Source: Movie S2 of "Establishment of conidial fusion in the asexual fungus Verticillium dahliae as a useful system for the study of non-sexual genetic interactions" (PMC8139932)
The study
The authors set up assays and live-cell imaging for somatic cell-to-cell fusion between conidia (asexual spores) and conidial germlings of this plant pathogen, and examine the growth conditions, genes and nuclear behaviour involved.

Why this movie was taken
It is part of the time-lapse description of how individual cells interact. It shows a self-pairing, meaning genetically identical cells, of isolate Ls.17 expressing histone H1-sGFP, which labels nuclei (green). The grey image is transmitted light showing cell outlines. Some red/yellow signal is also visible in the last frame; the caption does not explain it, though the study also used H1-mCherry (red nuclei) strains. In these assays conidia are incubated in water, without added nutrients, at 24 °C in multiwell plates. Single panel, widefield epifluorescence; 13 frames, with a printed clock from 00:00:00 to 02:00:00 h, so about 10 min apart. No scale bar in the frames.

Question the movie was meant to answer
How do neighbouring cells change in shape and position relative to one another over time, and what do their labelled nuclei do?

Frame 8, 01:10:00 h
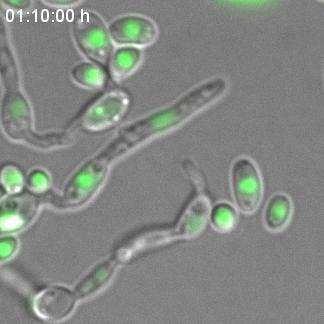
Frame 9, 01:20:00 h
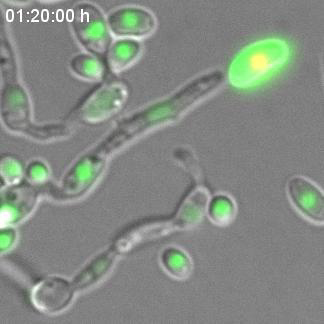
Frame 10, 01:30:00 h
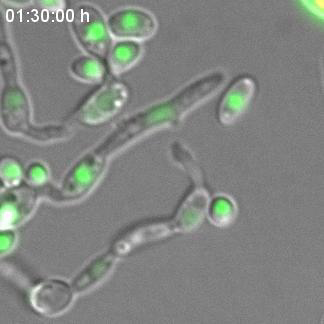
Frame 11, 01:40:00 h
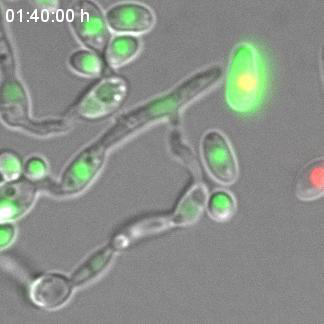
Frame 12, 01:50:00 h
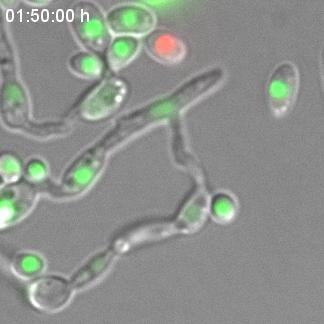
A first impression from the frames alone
The germling answers at a distance by opening a new growth site on its flank while its own tip stays idle. Frames: a faint notch at 01:20 becomes a bump at 01:30 and a peg aimed at the projection at 01:40, before clear contact. The germling's main tip does not visibly advance over the whole movie. Knowledge: reciprocal chemotropic homing is known in Neurospora. Inference: the signal does not simply redirect the existing tip. It creates a second polarity site in a mature side wall, so the main tip may be dormant while the flank remains competent. The reply is also late and fast: the projection had been growing for about an hour before the germling visibly responded, which suggests a distance or concentration threshold.

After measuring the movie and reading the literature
Fungal cell grows a side peg before contact
In one filmed pair, a fungal cell bulged from its side towards its neighbour's fusion tube while the two were still about 2 micrometres apart, and its own tip did not grow; the authors already describe this as an "induced peg".

What cannot be tested comes first: these files hold no signalling marker, no perturbation of this pair and no focal stack, so the cause of the event below is inferred, and it is fully resolved in one pair only.

Two conidial germlings of Verticillium dahliae are joining. The lower cell sends out a thin tube from 00:20 onwards. The upper germling does nothing visible for an hour, then bulges from its side wall towards the tube, and the two become a bridge. The first reader saw this correctly.

After aligning each frame on the upper germling, its lower wall is flat from 00:00 to 01:10. At 01:20 it steps out at a single spot, at 01:30 a peg stands there, and afterwards that spot is the base of the bridge. About 22 px of clear background separates peg and tube at 01:20 and 9 px at 01:30, roughly 2.3 and 1.0 µm by the scale bar of Fig. 3a. So the response starts before visible contact. By 01:40 the two are touching; the reader placed this frame before contact. The germling's own tip moves no more than about 1 px in two hours.

The best explanation is induction of a peg by the approaching tube. The tube also re-aims at the peg between 01:20 and 01:30, so the exchange may be mutual, and a branch that began on its own cannot be fully excluded. Three parts of the reader's interpretation go too far. The peg is not notably fast: its speed resembles the tube's. The tip was still before the tube emerged, so it was not switched off by the partner. And a distance threshold is weakened by S1, where close neighbours waited one to over two hours before bridging.

No other opened movie repeats the full event (0 of 5). Two are partly similar: in S1 a bridge arises from a mature side wall, with no open gap resolved, and in S4 a conidium end becomes pointed towards a tube tip. S3 is tip-to-tip; S5 and S6 begin too late.

The finding is the paper's own. The text defines type I fusion as growth of a tube towards a partner and fusion with a "peg" "induced in the latter shortly before fusion", cites this movie, and Fig. 3a marks the peg. The figure's intermediate time labels seem about 10 minutes earlier than the movie clock. Tip-to-side and one-sided fusions are also reported in Fusarium. What is left is the gap, the lag and the static tip, from one pair. Interest is low.

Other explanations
1. The recipient was already making a lateral branch/CAT and the tube homed onto it. For: the tube visibly re-aims between frames 9 and 10. Against: the flank is flat for the first 50 min of tube growth. Hard to separate from mutual signalling; about 0.12.
2. Contact-induced swelling, with contact out of focus. For: one focal plane, no stack. Against: clear background about 22 px wide at frame 9 and 9 px at frame 10; about 0.03.
3. Artefact of drift, focus or a passing conidium. Against: local registration, and the peg persists and becomes the bridge; below 0.01.
4. Response time set by recipient or partner competence (age, starvation) rather than distance. For: the long waits at close range in S1. Against: nothing measured here. This concerns timing and can hold together with induction.
5. "The signal redirects polarity from tip to flank". Not supported: the tip was already static at frame 1, before the tube emerged.

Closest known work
Nearest: PMC8139932 (opened, source): same movie, same event, same reading (induced peg). Left as new: only the gap, lag and static-tip numbers, from one pair.
PMC5937734, Fusarium oxysporum CATs (opened at passages), nearest outside the source: CATs from conidia or germ tubes, tip or subapical; tip-to-tip, tip-to-side and side-to-side fusion; 80% (n=46) with two CATs, 20% with one CAT growing to a partner; maximum homing distance about 8 µm, and 15 µm cited for Neurospora. Differs: other species, no peg timing in the passages read.
PMC3068686, Neurospora ham-5/rcm-1/rco-1 (opened at passages): fusion hyphae arise as branches and grow towards each other or towards other vegetative hyphae; the returned passages do not describe pegs.
PMC13075794, Neurospora EOP-1 (opened at passages): oscillating EOP-1 marks fusion-competent cells; branches attract one another. No side-wall peg in the passages read.
PMC6455062, review (opened at passages): germling and hyphal fusion mechanistically equivalent.
PMC3271119, Colletotrichum (opened at passages): no relevant peg passage found.
PMC4383479, Epichloë hyphal fusion (search hit only; not opened).

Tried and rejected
An automatic threshold tracker for the tube tip agreed with the images in frames 3-6 but failed from frame 7 on, because the tube's contrast changes; its later values were discarded and gaps were read from line profiles. "Unusually fast" was rejected: peg and tube speeds are comparable at 10-min sampling. A simple distance threshold was weakened by S1, where close neighbours waited one to over two hours. A faint bridge-like structure joins the recipient's upper flank to the granular conidium from frame 1; whether it is a fusion cannot be told. In sampled S1 frames no obvious flank peg without a facing partner was seen, a visual check only and not a count.

